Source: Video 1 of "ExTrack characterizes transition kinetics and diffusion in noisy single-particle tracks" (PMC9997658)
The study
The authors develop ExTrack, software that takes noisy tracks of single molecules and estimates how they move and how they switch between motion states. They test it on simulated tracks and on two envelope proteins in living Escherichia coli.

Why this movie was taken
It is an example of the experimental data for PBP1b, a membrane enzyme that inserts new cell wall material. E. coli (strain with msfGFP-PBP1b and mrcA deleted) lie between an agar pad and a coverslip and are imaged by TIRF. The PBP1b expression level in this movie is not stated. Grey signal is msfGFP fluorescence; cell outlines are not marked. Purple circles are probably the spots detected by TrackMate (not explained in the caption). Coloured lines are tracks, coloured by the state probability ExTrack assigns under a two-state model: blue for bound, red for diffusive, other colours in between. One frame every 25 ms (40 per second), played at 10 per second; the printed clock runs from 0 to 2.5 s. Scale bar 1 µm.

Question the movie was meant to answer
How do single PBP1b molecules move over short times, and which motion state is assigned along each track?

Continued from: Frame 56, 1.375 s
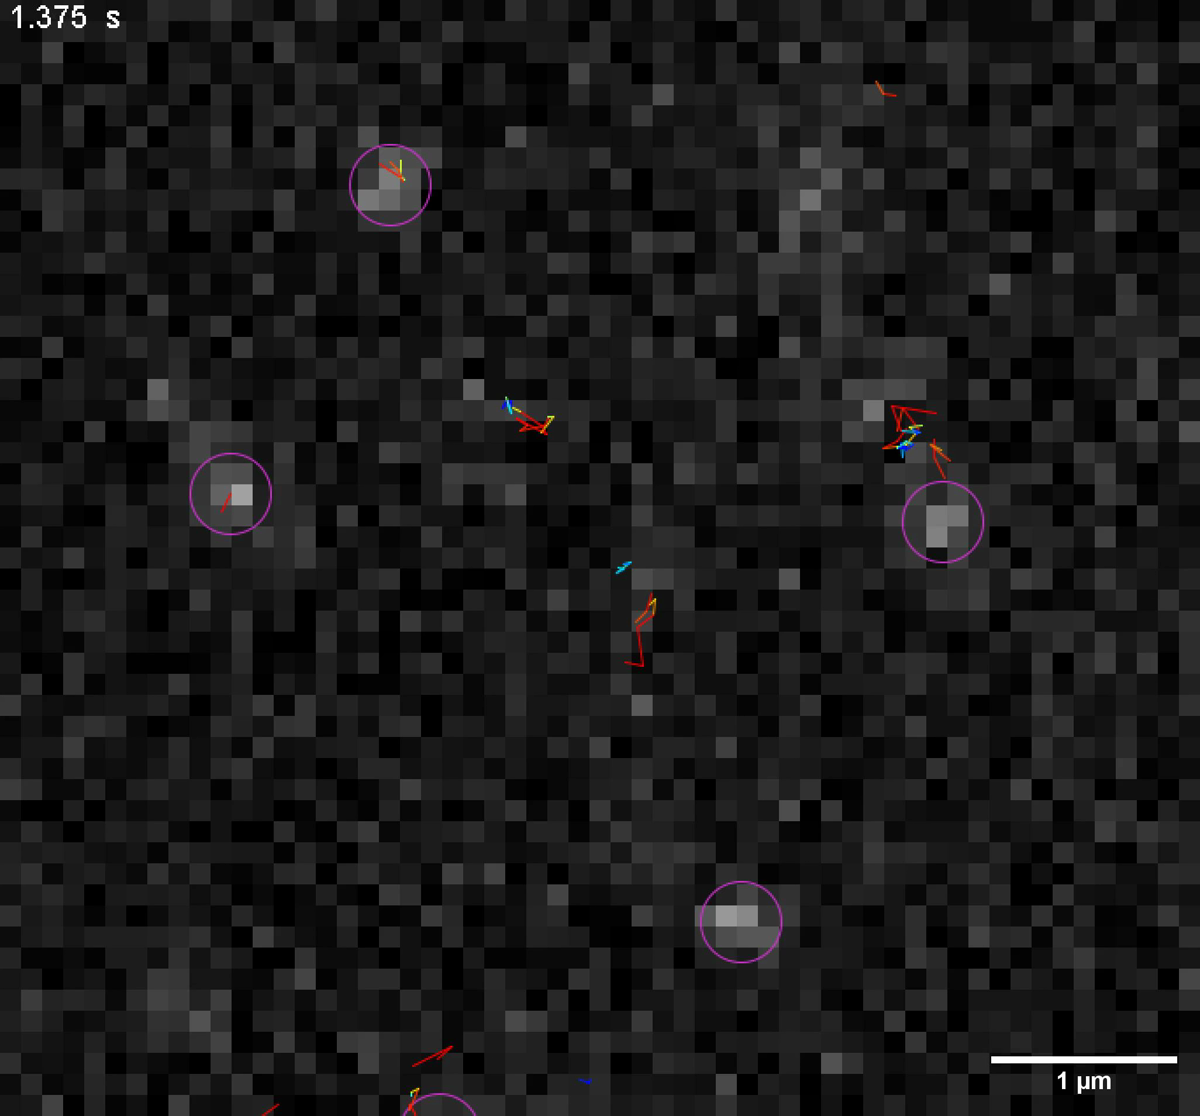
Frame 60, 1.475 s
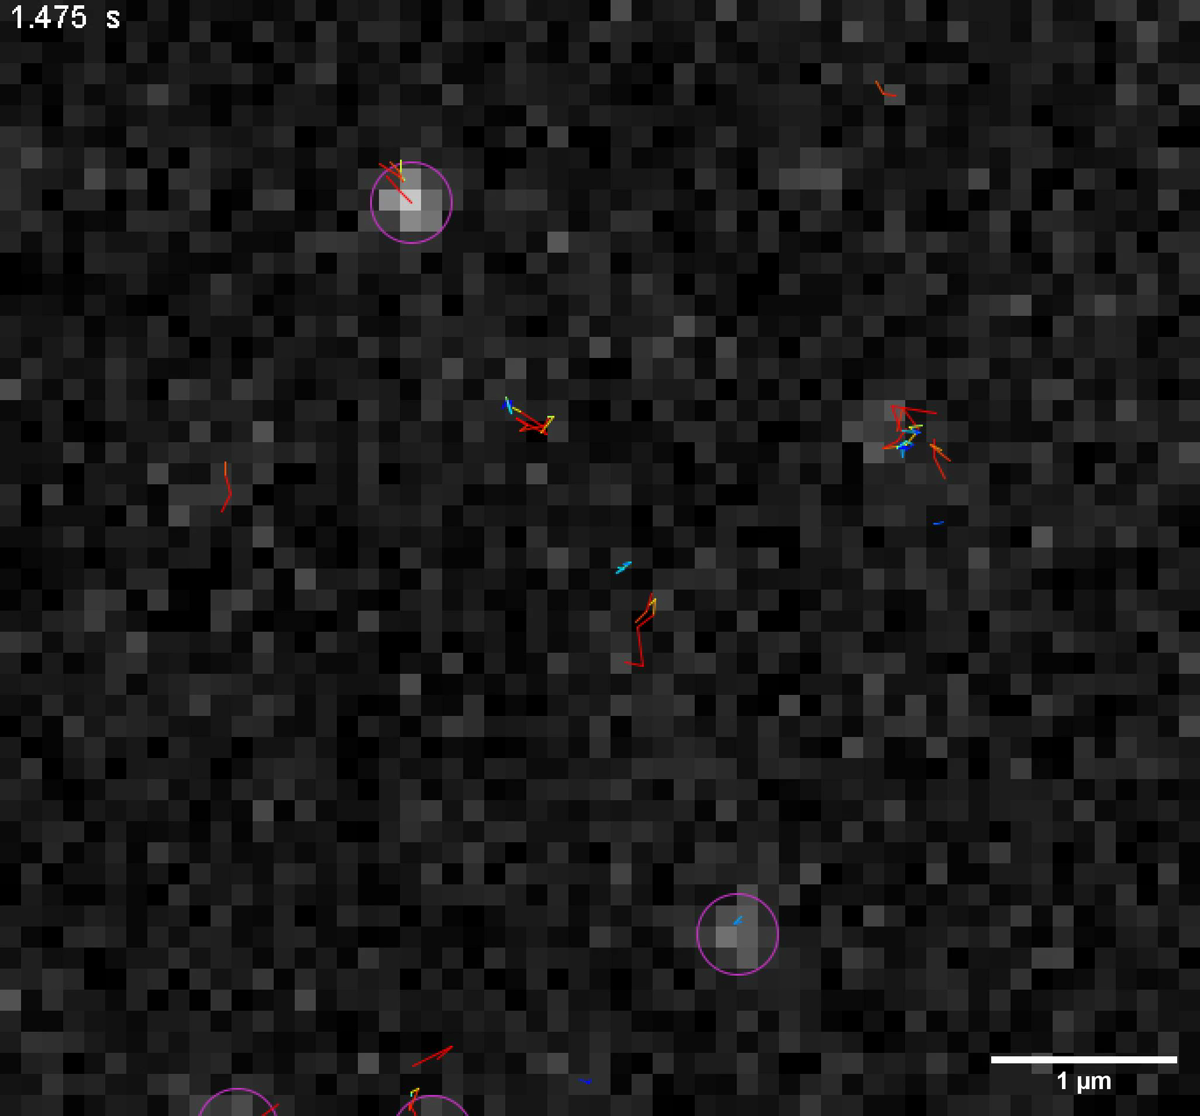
Two newly tracked PBP1b molecules behave as if held while others keep searching. The enzyme in the lower right stays within about 0.05 µm from 1.375 to 1.425 s, and signal is still within about 0.1 µm at 1.475 s after a brief dimming. At the right, PBP1b also wanders only about 0.05 µm over three positions. ExTrack scores both as bound, fitting anchoring by the wall or a partner, but the holds are short. The right-hand spot is lost by 1.450 s, leaving dim signal nearby, so release and msfGFP bleaching are both possible.

Higher in the field, PBP1b moves about 0.2 µm in 50 ms and is scored diffusive, weakening my suggestion of confined search. It is brightest while moving, so earlier brightening and sharpening were weak evidence of slowing. At the left, PBP1b steps about 0.12 then 0.06 µm, still scored diffusive, before its signal spreads out and fades, consistent with faster search or signal loss.

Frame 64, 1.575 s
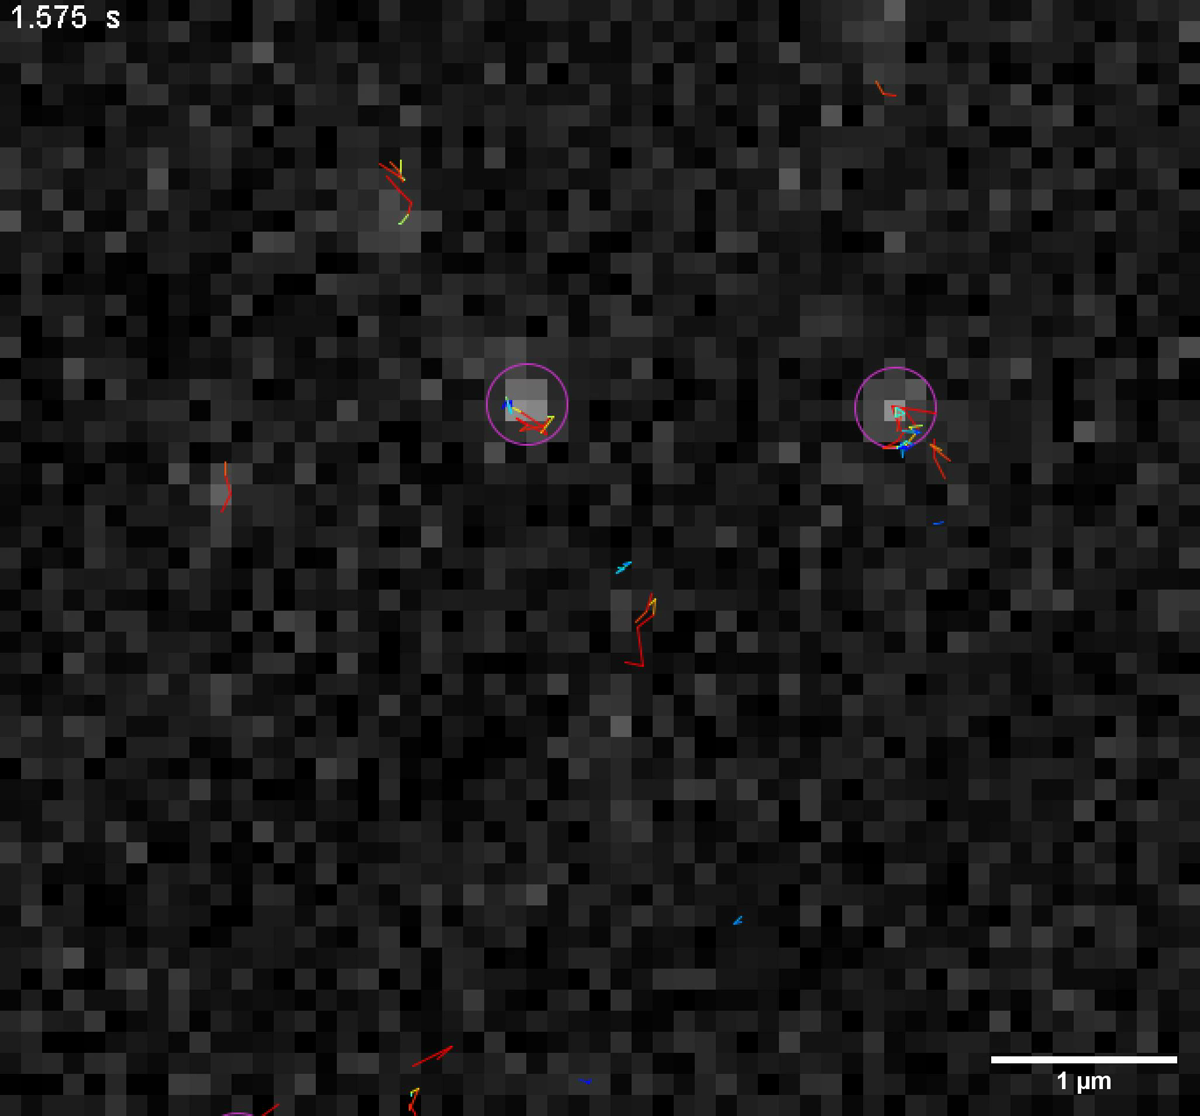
Another PBP1b molecule to the right may now be held. From 1.500 to 1.575 s, its four positions stay within about 0.06 µm, but ExTrack gives an intermediate score that only leans toward bound, about 0.2 µm from the earlier holds there. Anchoring by the wall or a partner fits, but slow diffusion is not excluded, and neighbouring enzymes leave its identity uncertain.

Higher in the field, PBP1b slows from two 0.06 µm steps to about 0.02 µm or less, and its score shifts from diffusive to intermediate. It then loses its mark with faint signal remaining, so capture is only possible.

Above the centre, PBP1b is marked for the first time in over half a second, about 0.1 µm from the long hold, after diffuse signal appeared nearby. This probably reflects an enzyme arriving or slowing there, though the original one may have recovered its fluorescence.

In the lower right, PBP1b reappears almost exactly at its held site at 1.525 s before fading, supporting anchoring with intermittent dimming. At the left, PBP1b is marked again on its earlier track, so complete signal loss is now less likely.

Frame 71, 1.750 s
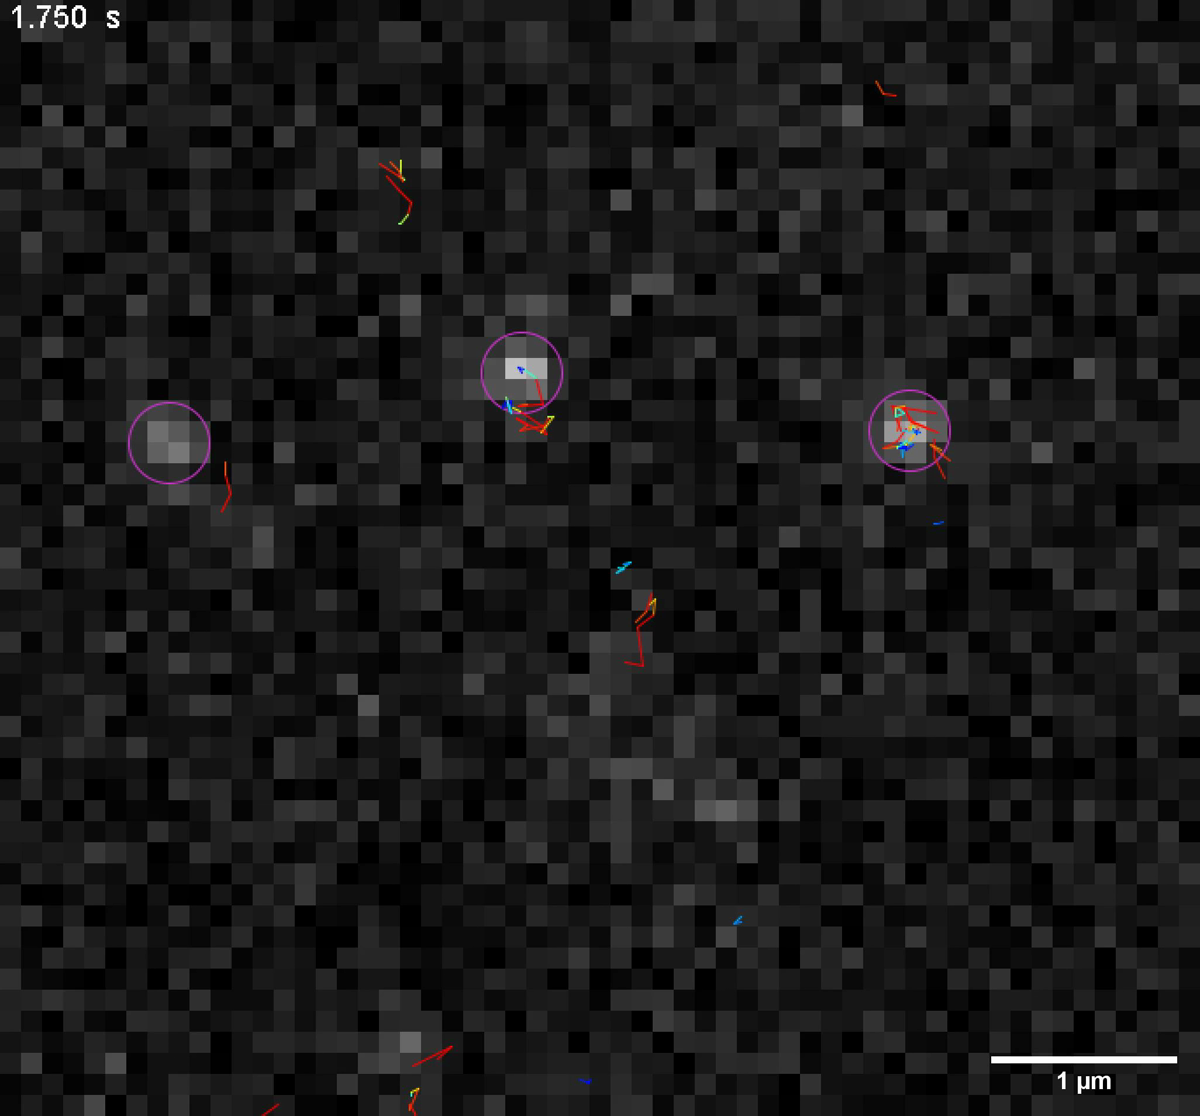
Above the centre, a PBP1b molecule seems to move past the old hold site and then become held at a new one. It takes steps of about 0.13 and 0.15 µm up to 1.650 s, scored diffusive, and a shorter one scored intermediate, then stays within about 0.03 µm from 1.675 to 1.750 s, scored bound, roughly 0.2 µm from the long hold. Capture by the wall or a partner fits, though four still positions remain a short record. The movement weakens my suggestion that it was slowing at the old site.

To the right, the apparent hold ends: PBP1b shifts about 0.2 µm by 1.650 s, is unmarked for one frame, then moves about 0.15 µm back in one step, scored mostly diffusive. Its signal broadens and has two bright parts, so an overlapping neighbour may again be contributing.

At the left, PBP1b signal wanders without forming a new track. Below the centre, diffuse, unmarked signal builds up, probably fast or out-of-focus PBP1b that detection misses.

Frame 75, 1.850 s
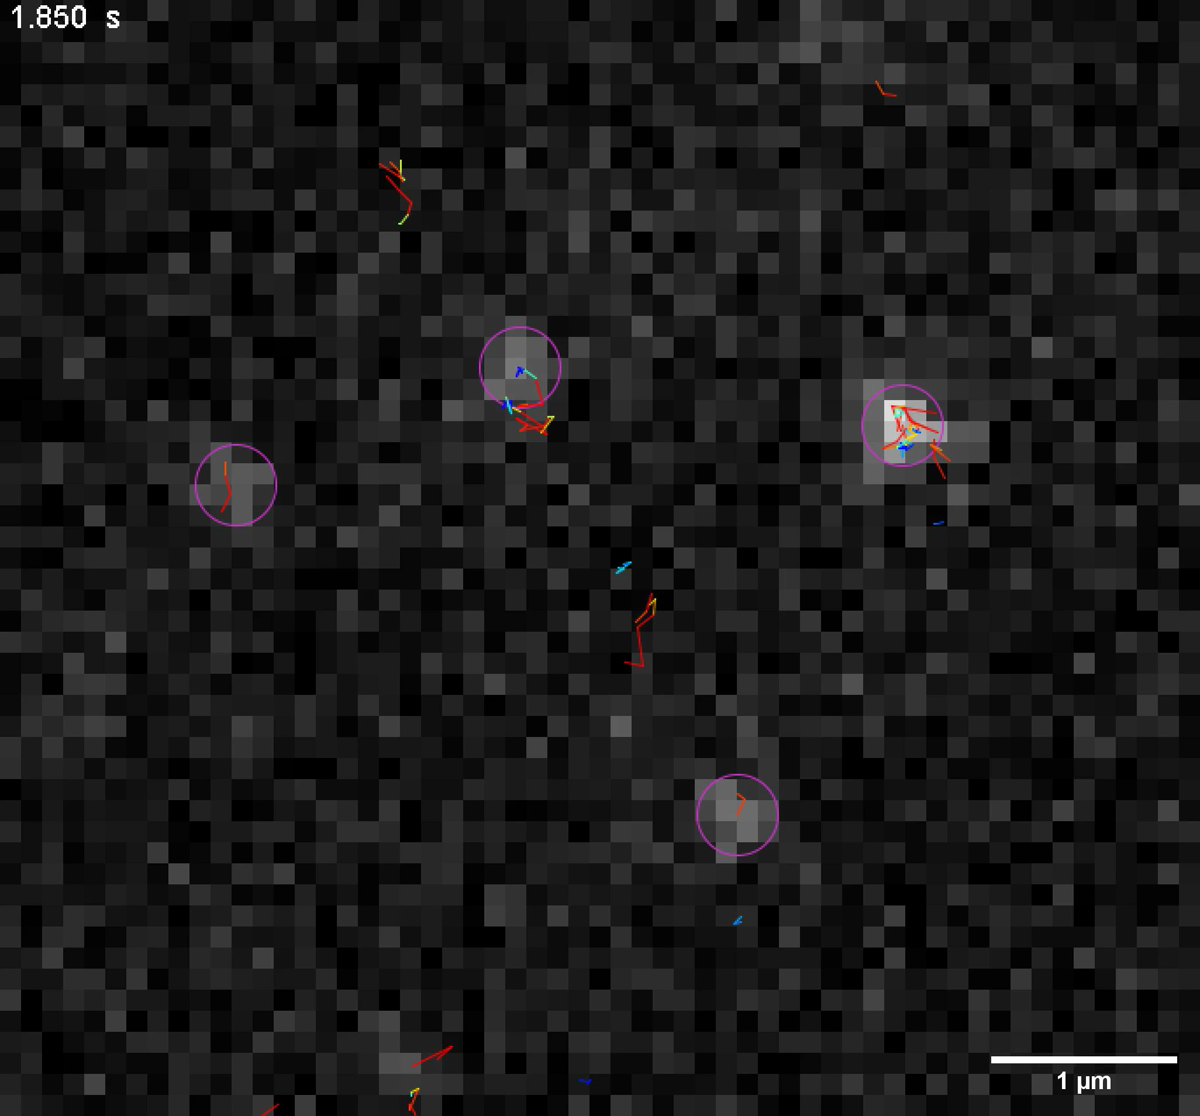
The PBP1b molecule above the centre stays at its new site, strengthening the case for capture there. From 1.675 to 1.850 s it remains within about 0.05 µm and ExTrack keeps it bound, so about 175 ms of stillness makes chance diffusion less likely than it was with four positions. Its spot dims toward the end without shifting, so weaker fluorescence does not imply release.

To the right, PBP1b moves within about 0.06 µm until 1.825 s, then shifts about 0.08 µm, and its score goes from intermediate to diffusive. The signal brightens and extends to one side at that moment, so another enzyme probably overlaps it, making this apparent movement insecure.

Below the centre, PBP1b becomes trackable where signal had been diffuse, moving about 0.06 then 0.09 µm, scored diffusive. This supports the diffuse signal being PBP1b, previously too fast or out of focus to mark. At the left, marked positions about 0.2 µm apart fit continued search, but are not joined.

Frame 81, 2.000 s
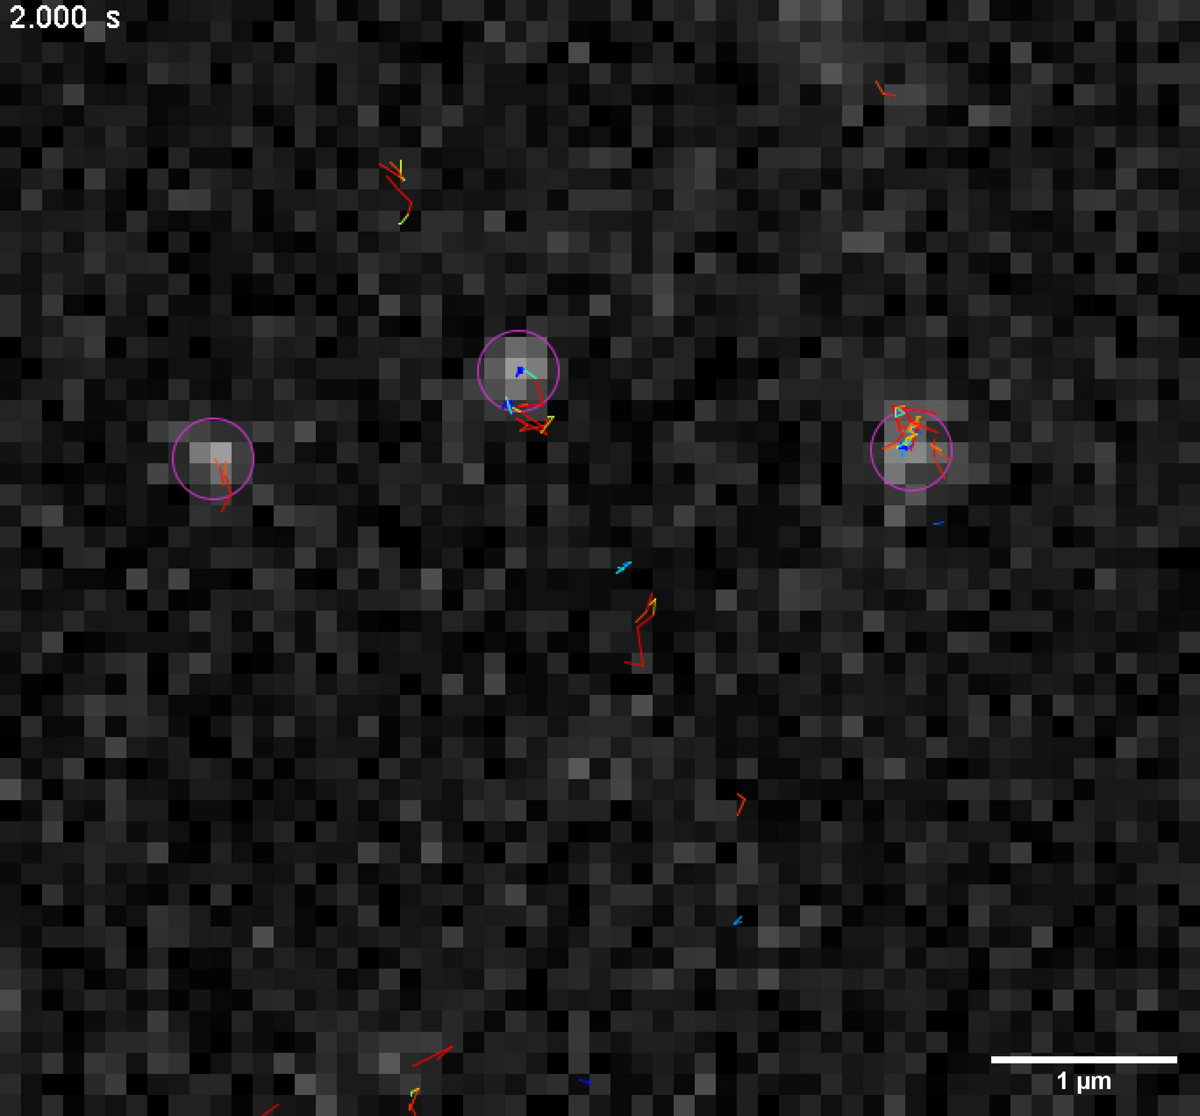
The PBP1b molecule above the centre remains held, now giving the movie's longest clear hold. From 1.675 to 2.000 s it stays within about 0.05 µm and ExTrack keeps it bound. Its spot recovers, peaks at 1.950 s and dims again without moving, so msfGFP brightness varies independently of anchoring. Chance diffusion is now an unlikely explanation, but whether the wall or a partner holds it, and whether it is making wall, remains unseen.

To the right, PBP1b wanders in steps of up to about 0.13 µm, with intermediate to diffusive scores. Its signal falls to less than half between 1.875 and 1.925 s, then doubles by 1.975 s, when a second bright part is visible. A permanently bleached molecule would not recover, so flicker or an overlapping enzyme leaving and another arriving is more likely, and identity stays insecure.

At the left, PBP1b forms a track again, moving about 0.15 µm in 50 ms, scored diffusive, even as it brightens. Below the centre, the searching molecule is lost by 1.875 s; faster diffusion, leaving the TIRF field and bleaching all remain possible.

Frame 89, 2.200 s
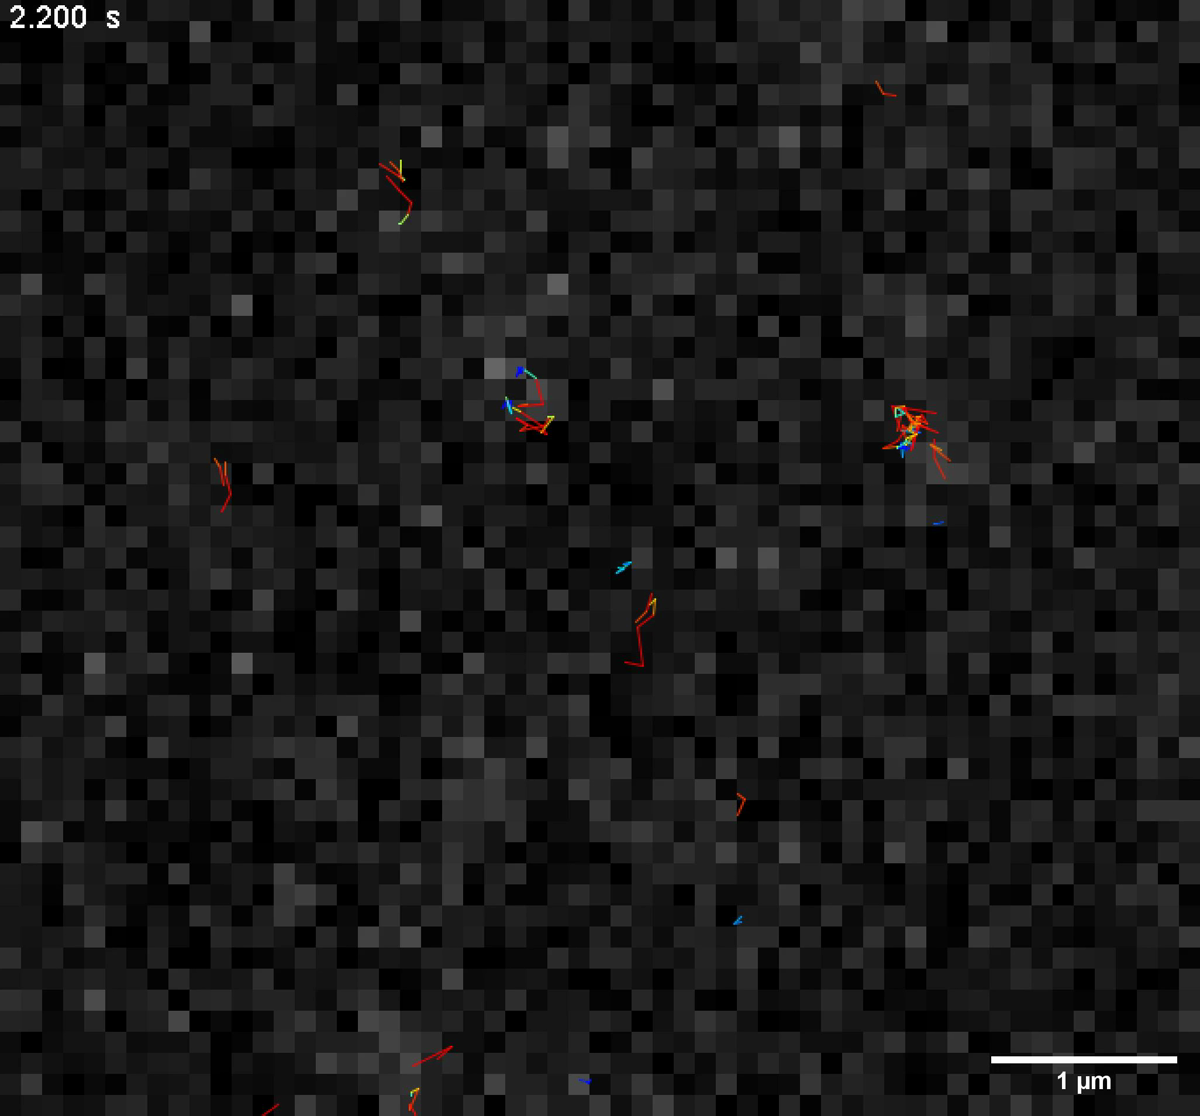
PBP1b's longest clear hold, above the centre, reaches about 375 ms before its spot is lost. The enzyme stays at the same position, bright and bound-scored, through 2.050 s, extending the evidence for anchoring by the wall or a partner. By 2.075 s it is unmarked with only weak signal left in place, and from 2.100 to 2.200 s intermittent faint signal lies about 0.1 µm to one side. Such a sudden loss fits msfGFP bleaching beside a dim neighbour, but release into fast movement would look the same.

To the right, PBP1b steps about 0.2 µm by 2.025 s, then moves up to about 0.13 µm between frames, scored mostly diffusive. Two patches about 0.4 µm apart at 2.100 s merge into one bright spot at 2.125 s, again favouring two neighbouring enzymes. Most signal there is gone by 2.175 s, through faster movement, bleaching or exit from the TIRF field.

Near the lower edge, weak PBP1b signal has lingered around one place since about 1.750 s but was marked only once, so a slow enzyme may be sitting below detection.

At the left, PBP1b signal spreads and fades. No spot is marked at 2.200 s, but this does not mean the membrane lacks PBP1b.

